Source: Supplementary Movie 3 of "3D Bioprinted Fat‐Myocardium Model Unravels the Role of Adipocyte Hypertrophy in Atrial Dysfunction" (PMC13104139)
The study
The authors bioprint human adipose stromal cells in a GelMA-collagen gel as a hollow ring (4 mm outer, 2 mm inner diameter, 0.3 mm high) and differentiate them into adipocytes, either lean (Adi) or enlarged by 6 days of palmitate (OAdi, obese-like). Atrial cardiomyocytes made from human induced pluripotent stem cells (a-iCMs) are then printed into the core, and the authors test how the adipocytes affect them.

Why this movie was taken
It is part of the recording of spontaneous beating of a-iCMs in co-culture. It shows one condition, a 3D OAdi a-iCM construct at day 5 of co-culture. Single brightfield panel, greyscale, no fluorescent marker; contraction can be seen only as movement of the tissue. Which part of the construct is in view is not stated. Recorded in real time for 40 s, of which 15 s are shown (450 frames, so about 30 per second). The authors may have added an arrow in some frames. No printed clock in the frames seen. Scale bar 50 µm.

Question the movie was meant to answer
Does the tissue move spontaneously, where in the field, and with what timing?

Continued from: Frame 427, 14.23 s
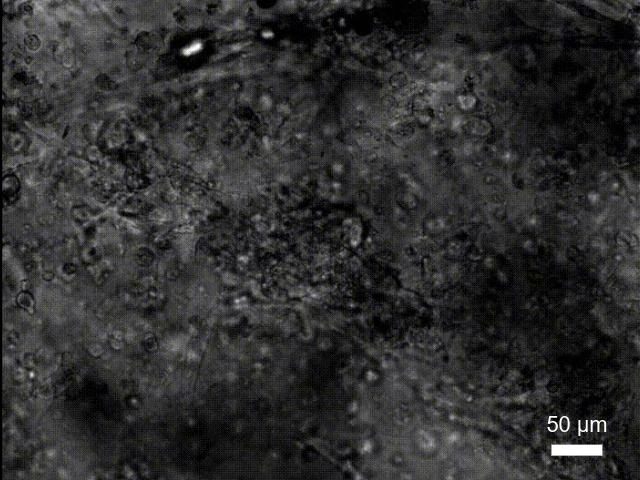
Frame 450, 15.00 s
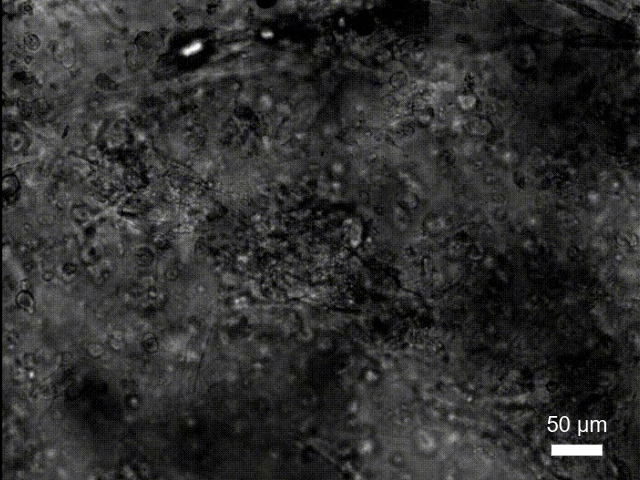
The cells finish relaxing and then rest, with no new contraction. Displacement at the lower margin and shoulder falls from about 0.8 µm at 14.23 s to 0.3 µm at 14.50 s and 0.1–0.2 µm at 15.00 s, so the last part of the recoil is a slow tail. The lower-margin line and shoulder strand become distinct again, and the upper-edge body stays smooth. The neighbouring cluster also returns to its resting position. Fast recoil followed by slow creep is what would be expected if sarcomeres release first and the viscoelastic gel then follows.

A quiet state is expected here, since at intervals of 1.9–2.2 s the next onset would fall after 15 s. The movie thus shows six similar, reversible contractions shared by the aggregate and its surroundings, at intervals of about 1.9, 3.9, 1.9, 1.9 and 2.2 s. The long interval contains the skipped beat. The rhythm is spontaneous as far as is described and clearly irregular, but one recording cannot assign the cause to the enlarged adipocytes.

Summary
Cardiomyocytes generally contract when calcium entry triggers further release from the sarcoplasmic reticulum; clearing that calcium lets sarcomeres release while cells and matrix spring back. Here tissue in and around one packed aggregate, about 150 µm across, contracted and recovered six times, most likely because atrial cardiomyocytes in or beneath it were beating. Onsets came near 1.47, 3.41, 7.32, 9.25, 11.15 and 13.36 s. Each time the aggregate's shoulder side was drawn in by about 2.5 µm, the lower-margin line was lost and the upper-edge body turned granular; half of the shift had been recovered near 2.3, 4.3, 8.2, 10.1, 12.0 and 14.2 s. The neighbouring cluster and more distant gel moved too, by about 1–2 µm, toward the shoulder half of the aggregate, starting within about 0.1 s. A contraction due near 5.35 s did not come: the whole field stayed at rest from about 5 to 7.3 s. This is the skipped beat that the authors mark with the arrow. The gel just below the aggregate moved by less than 0.5 µm, which argues against drift. Without markers, cell identity and adipocyte influence remain unproven.

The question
The movie answers it. The tissue moves repeatedly, and no stimulation is described, so spontaneous beating is the best reading. Motion is strongest along the aggregate's shoulder side and lower margin but extends across most of the field, including the neighbouring cluster and the gel on the far side. The intervals are about 1.9, 3.9, 1.9, 1.9 and 2.2 s: a base rate near 31 beats per minute, with one dropped beat and one mildly long interval. The best evidence for the drop is that displacement at the margin stays at or below 0.2 µm when the beat was due, against about 2.5 µm in each beat. Each contraction spends about 0.8 s above half height. Video refresh is visible in places but does not set the onsets, which are continuous movements with the same pattern in every beat.

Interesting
1. One beat was skipped in the aggregate and the cluster together, and the 3.9 s gap is almost exactly two normal intervals. This suggests that the pacemaker kept time but one impulse failed to produce a contraction, by exit block or failed calcium release; a chance pause is also possible. Factors released by human epicardial fat lower the inward rectifier current and connexin43 in rat cardiomyocytes (PMC9558493), which could favour such failures. Confidence is high for the skip, low for the cause. The authors' calcium movie of an OAdi construct also shows uneven intervals, about 2.3–4.8 s. Simultaneous voltage and calcium imaging, compared with lean and adipocyte-free constructs, would separate the causes.

2. Each contraction lasted about 0.8 s at half height, whatever the interval before it, and was no stronger after the pause. Atrial engineered tissue paced at 3 Hz takes about 80 ms to peak and 120 ms to relax (PMC6294072). Slow calcium removal, slow beating or drag from the gel could explain the difference. Confidence is high for the duration, low for the cause. Calcium imaging in gels of different stiffness would test it.

3. The aggregate, cluster and outer gel start to move within a frame or two of each other and converge on the aggregate's shoulder half. The cluster could be electrically coupled muscle or passive tissue pulled through the matrix. Confidence is high for the shared motion, low for coupling. Faster calcium imaging with troponin and connexin staining would decide.

